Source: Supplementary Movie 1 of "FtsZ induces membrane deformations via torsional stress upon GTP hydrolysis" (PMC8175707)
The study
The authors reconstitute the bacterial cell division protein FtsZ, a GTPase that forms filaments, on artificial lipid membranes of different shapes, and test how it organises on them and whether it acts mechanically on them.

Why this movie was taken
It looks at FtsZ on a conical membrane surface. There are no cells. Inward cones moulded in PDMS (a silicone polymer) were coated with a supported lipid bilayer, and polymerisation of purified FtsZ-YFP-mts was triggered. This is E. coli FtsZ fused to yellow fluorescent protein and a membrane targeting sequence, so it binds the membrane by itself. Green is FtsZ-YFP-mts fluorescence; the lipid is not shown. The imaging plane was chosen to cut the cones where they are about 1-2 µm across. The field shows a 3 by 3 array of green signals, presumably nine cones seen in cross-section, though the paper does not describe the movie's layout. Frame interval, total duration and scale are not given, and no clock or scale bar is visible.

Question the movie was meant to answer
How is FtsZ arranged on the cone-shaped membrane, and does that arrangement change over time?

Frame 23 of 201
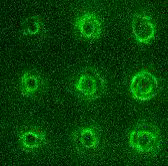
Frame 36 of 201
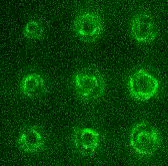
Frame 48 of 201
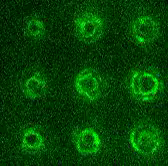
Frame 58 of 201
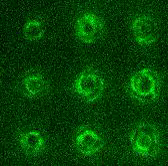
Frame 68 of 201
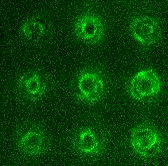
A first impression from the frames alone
Spiral-like paths in the central cone seem to keep one handedness throughout. Seen: when the path can be traced, moving outward from the inner ring is clockwise as viewed. The lower end curls inward at frame 23, the outer strand leaves the ring's right side and runs under it at 81 and 102-109, the ring's top runs into the right arm at 172-183, and an overlapping turn appears at 201. The structure was remade several times in between. Inference: if hoops touched by chance, both handednesses should occur. A repeated one suggests that filament twist or a preferred tilt sets the winding. If density travels counterclockwise along this path, it runs toward the inner, probably deeper, end, so rotation and slope position could be coupled like a screw. This rests on one cone and few legible frames.

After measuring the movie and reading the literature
FtsZ spirals in cones favour one handedness
In the one available movie, bands of the bacterial division protein FtsZ inside nine tiny membrane-coated cones wind more often in one screw sense than its mirror image, in nine of nine cones and whichever way they are turning; the cause is untested.

What could not be tested comes first: there is one cone movie, nine cones sharing one optical path, no z-stack, no mutant control, and unknown image orientation. Cause is therefore inferred.

FtsZ is a chiral filament; on flat bilayers this construct turns one way. The source paper says that preference is absent in cones, where vortices turn both ways. The first reader saw spirals in the central cone keeping one handedness.

The bias is real in the pixels but not absolute. In the central cone 87% of independent bins wind outward-clockwise, with mixed frames between. After removing each cone's static pattern, nine of nine cones share the sign (p=0.004), as do 137 of 171 windows. One window in five therefore disagrees; without static subtraction one cone is neutral, and two weak cones depend on the chosen centre. The nine-cone mean, about 0.13, is twice the largest value from achiral simulations. Nine of ten legible, randomly mirrored images agreed by eye, though I selected them.

The strongest rival was passive winding: faster turning near the centre shears bands into trailing spirals. I simulated it. It predicts a strong negative link between rotation and handedness, and reversed spirals during clockwise turning. The movie shows no negative link, and handedness remains positive in clockwise windows in nine of nine cones. Winding thus does not follow rotation direction, which favours a preferred tilt of the filaments. A shared optical asymmetry is less likely, since all pooled sectors agree, but remains possible.

Patterns also drift inward in nine of nine cones, beyond simulation noise and without common ring shrinkage. Rotation is weakly counterclockwise on average, with 59 of 171 windows clockwise, so the paper's two-way observation holds. The reader's screw idea, density running along the arm towards the tip, is not established: simulated travel along an arm gives almost no radial signal in my measure. The counterclockwise bias also differs from the clockwise flat-surface rule, and without image orientation I cannot say why.

The paper's cone figures (1c-e, S1a) and text contain no handedness measurement, only a remark that growth toward the tip is clockwise and away is counterclockwise. The nearest paper opened, PMC5979038, concerns flat rings. What is left as new is handed winding on a cone that does not depend on rotation direction. Arumugam 2012 could not be read. An N-terminal mts fusion should reverse the winding; z-stacks should show continuous helices.

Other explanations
(1) Trailing spirals wound by differential rotation, without preferred tilt, about 5%: test now run with a positive control. The simulated mechanism gives rho -0.46 to -0.78 between rotation and handedness, and reversed handedness (-0.14 to -0.24) in clockwise windows. Data: rho +0.15, +0.09, 0.00 at lags of 0, 1, 2 windows; handedness +0.094 counterclockwise, +0.115 clockwise; 9/9 cones positive in clockwise windows (2-10 windows each). Excluded in the form simulated.
(2) Closed hoops or patches touching by chance, about 10%: single frames scatter widely (hoop null sd 0.116) and weak cones prove nothing alone; 9/9 agreement and a mean twice the simulated maximum speak against. Separate hoops at different depths cannot be excluded frame by frame without z-stacks.
(3) Shared optical or mould asymmetry, about 15%: nine cones share one optical path, so they are not independent for this. Static subtraction strengthens the signal and all eight pooled sectors are positive, and achiral gaps read about 0, but a lipid-channel movie or mirrored mount is missing.
(4) Focus drift as the source of inward motion, about 5%: no common ring shrinkage; does not explain handedness.

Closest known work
Nearest: PMC5979038 (opened by keyword): same FtsZ-YFP-mts on flat bilayers, conserved clockwise rotation, reversal with N-terminal mts, intrinsic helicity proposed. Left as new: handed winding, independent of rotation direction, on a conical wall. PMC8175707 (source, opened): same movie, two-way rotation; no handedness or inward drift. PMC10709145 (opened by keyword): curved, clockwise-biased FtsZ paths on flat membrane and model with signed curvature; no cone. PMC2776577 (opened by keyword): model with metastable helical bundles on a cylinder; no handedness in passages read. PMC6566678 (opened by keyword, references only returned): attachment and torsion shape filaments on lipid; cites Arumugam 2012 on FtsZ and membrane topography, which I could not open and may already report a preferred tilt. PMC6692377 (abstract only): simulated chiral rods form helical assemblies on tubes.

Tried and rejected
Per-frame raw handedness: one cone at zero, several low z. m=1 cross-spectrum: noisy, mixed sign. Window correlation of rotation with radial motion: partly forced. Shuffled-frame and gap radial ratios: unusable, denominator vanishes. Single simulations: too scattered, replaced by repeats. The along-arm transport claim: not supported by my radial metric and dropped. No speeds are given because the frame interval is unknown. Tube handedness in Movie 3 cannot be read from one plane.

